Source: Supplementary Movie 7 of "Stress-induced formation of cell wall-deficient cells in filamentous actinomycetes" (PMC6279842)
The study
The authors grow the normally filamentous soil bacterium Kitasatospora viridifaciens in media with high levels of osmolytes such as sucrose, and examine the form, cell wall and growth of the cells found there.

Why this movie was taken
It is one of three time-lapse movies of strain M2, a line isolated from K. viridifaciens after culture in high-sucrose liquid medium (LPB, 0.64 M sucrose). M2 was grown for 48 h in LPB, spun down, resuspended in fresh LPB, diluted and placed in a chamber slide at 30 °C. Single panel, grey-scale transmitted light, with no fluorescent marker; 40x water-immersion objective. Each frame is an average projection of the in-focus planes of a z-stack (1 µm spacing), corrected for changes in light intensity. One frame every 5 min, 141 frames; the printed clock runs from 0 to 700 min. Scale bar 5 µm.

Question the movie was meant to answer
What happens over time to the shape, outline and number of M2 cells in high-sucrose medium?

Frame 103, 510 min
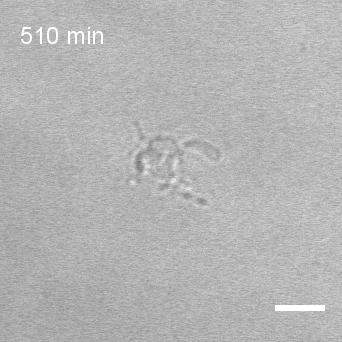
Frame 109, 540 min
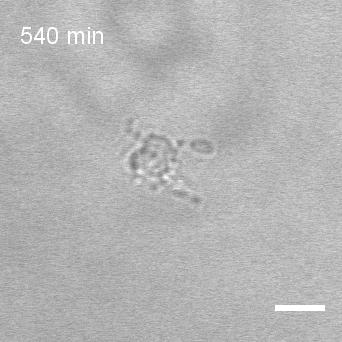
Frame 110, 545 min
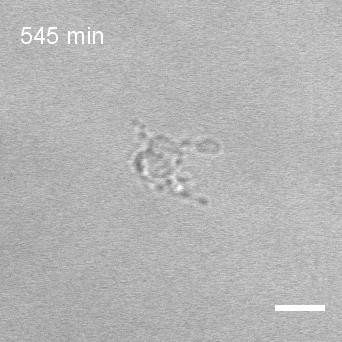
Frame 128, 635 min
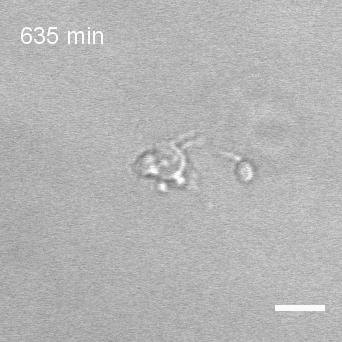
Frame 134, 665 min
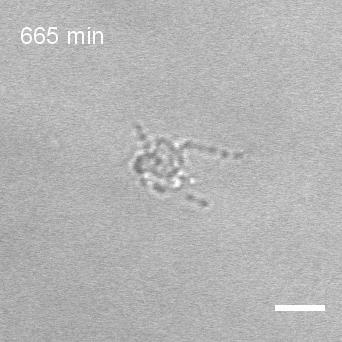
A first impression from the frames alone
Smooth tubes become evenly spaced bead rows that persist without visible scission. The opposite-corner tube is smooth at 485 min and beaded by 495. The oval's stalk has beads about 1.2-1.4 µm apart from 640 to 700 min, and the older strand is also beaded by 545. Soft membrane tubes can pearl when tension is high, but a simple fluid instability should coarsen or pinch off, and the stalk does neither for about an hour. Something may hold the necks open: membrane composition, residual wall, cytoplasm or nucleoid packed in each bead, or continued lipid supply. Regular beads could produce progeny of uniform size without a septum, though these may not all carry DNA.

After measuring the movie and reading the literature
Wall-less bacterium's membrane tubes bead up and persist
Thin tubes on one wall-less bacterial cell turn into strings of beads that stay in place for hours; a second cell does much the same, the process is already described in other bacteria, and the source paper draws it in its summary figure.

Strain M2 of Kitasatospora viridifaciens grows without a wall, and such L-forms multiply by deforming their membrane. The first reader saw smooth tubes become evenly spaced beads that neither merge nor break, and proposed that something holds the necks open. What that idea needs most, tube radius, neck continuity and DNA content, cannot be tested in this movie.

The beading itself is real. On one of the three projections of this one cell it can be timed. The dip between the two strongest spots is shallow (0.25-0.66) in 10 of 10 well-focused frames up to 485 min, and deep (0.84 or more) in 20 of 21 from 495 min. The exception, frame 119, is partly smooth in good focus. Signals are well above background. Defocus can hide beads, as at 660 min, but does not explain the step between two frames of equal cell-edge contrast. The stalk behind the oval lengthens as the oval shrinks to a ring. A second M2 cell, in Movie 5, makes a three-bead chain with uneven gaps, seen for more than two hours; Movie 6 could not be tested. That makes two cells in three M2 movies.

Evenness and stability are weaker. The opposite-corner 'row' mostly has two beads. Stalk gaps are all about 1.0-1.5 um in 5 of 8 late frames, but 3 of 8 hold gaps of 1.9-2.4 um. The two-bead gap falls from 1.71 to 1.24 um after 675 min, and the outer bead gains contrast relative to the inner (rho -0.63, 22 frames). That would fit slow coarsening, but tilt may contribute, and the inner bead's own decline is not significant.

The best explanation is common L-form tubulation and pearling. The cause is inferred; only the shape is seen. Persistence is not a puzzle in itself: Listeria L-forms make pearled strands that stay linked with continuous cytoplasm, and that paper points to the energy barrier to fission. Gram-positive protoplasts turn filaments into strings of beads. Special neck stabilisers are neither shown nor excluded.

The source paper presents this movie as tubulation. Its stills stop at 485 min, just before the beads, and the passages searched do not mention beads. Yet Fig. 6g draws tubulation as bead rows ending in a round bead, closely matching the last frames. What is left as new is a measured onset, a rough spacing and an uncertain hint of coarsening, in one cell.

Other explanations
1. Smooth wavy tube seen through focus, with z-averaging: about 7% as the whole cause. For: focus hops between frames, defocused frames such as 133 look smooth, frame 119 looks smooth again. Against: step between frames 98 and 100 at matched edge contrast, beads at neighbouring positions over many frames, chain in Movie 5. Needed test, raw z-stacks, not available.
2. Necks actively held open by composition, residual wall or packed nucleoids, in addition to pearling: about 10%. For: fairly regular stalk gaps, hours of persistence. Against: spacing and relative contrast drift, and published work explains persistence without it. Untested here.
3. Beads already separated and sticking together (can follow pearling): about 15%. For: troughs at background level. Against, by eye: rows keep their order, and the two-bead strand looks joined at frame 119. Needs bleaching.
4. Walled outgrowth or septation: under 3%. Against: hyphae in Movie 4 are thick, unbeaded and keep growing.

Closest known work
NEAREST, opened: PMC5123018, Listeria L-forms. 'Pearling': strands bearing small vesicles, transiently linked, time-lapse up to 10 h, cytoplasm continuous by bleaching. Same: beaded strands that persist. Differs: species; no onset time or bead spacing in the passages read.
Opened: PMC10963365, Gram-positive protoplasts; filaments become 'string-of-beads', likened to Rayleigh-Plateau instability, then detach and fragment. Same: tube-to-bead sequence. Differs: species, medium; detachment is seen.
Opened: PMC4244569, L-forms of C. glutamicum (another actinobacterium) and E. coli; blebbing/tubulation and scission from excess membrane.
Abstract openings only: PMC7018976, theory of beaded nanotubes; PMC9500057 and PMC12585849, K. viridifaciens L-forms, no bead rows mentioned there.
LEFT AS NEW: only a measured onset, a rough spacing and an uncertain coarsening trend, in one K. viridifaciens cell.

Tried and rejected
Two-peak scoring in every frame: poor-focus frames give spurious peaks, so only frames of similar edge contrast are compared. My first comparison left out three early frames of adequate contrast (81, 83, 84); the count is now given with them. Automatic stalk tracing merged or missed beads (124, 131, 133, 136), so it gives no bead-count time course. Bead width against tube width: 0.50-0.78 against 0.45-0.60 um, largely overlapping and near the optical limit. Spacing against radius: not possible. Even spacing on a two-bead strand: not testable. Movie 6: too crowded.

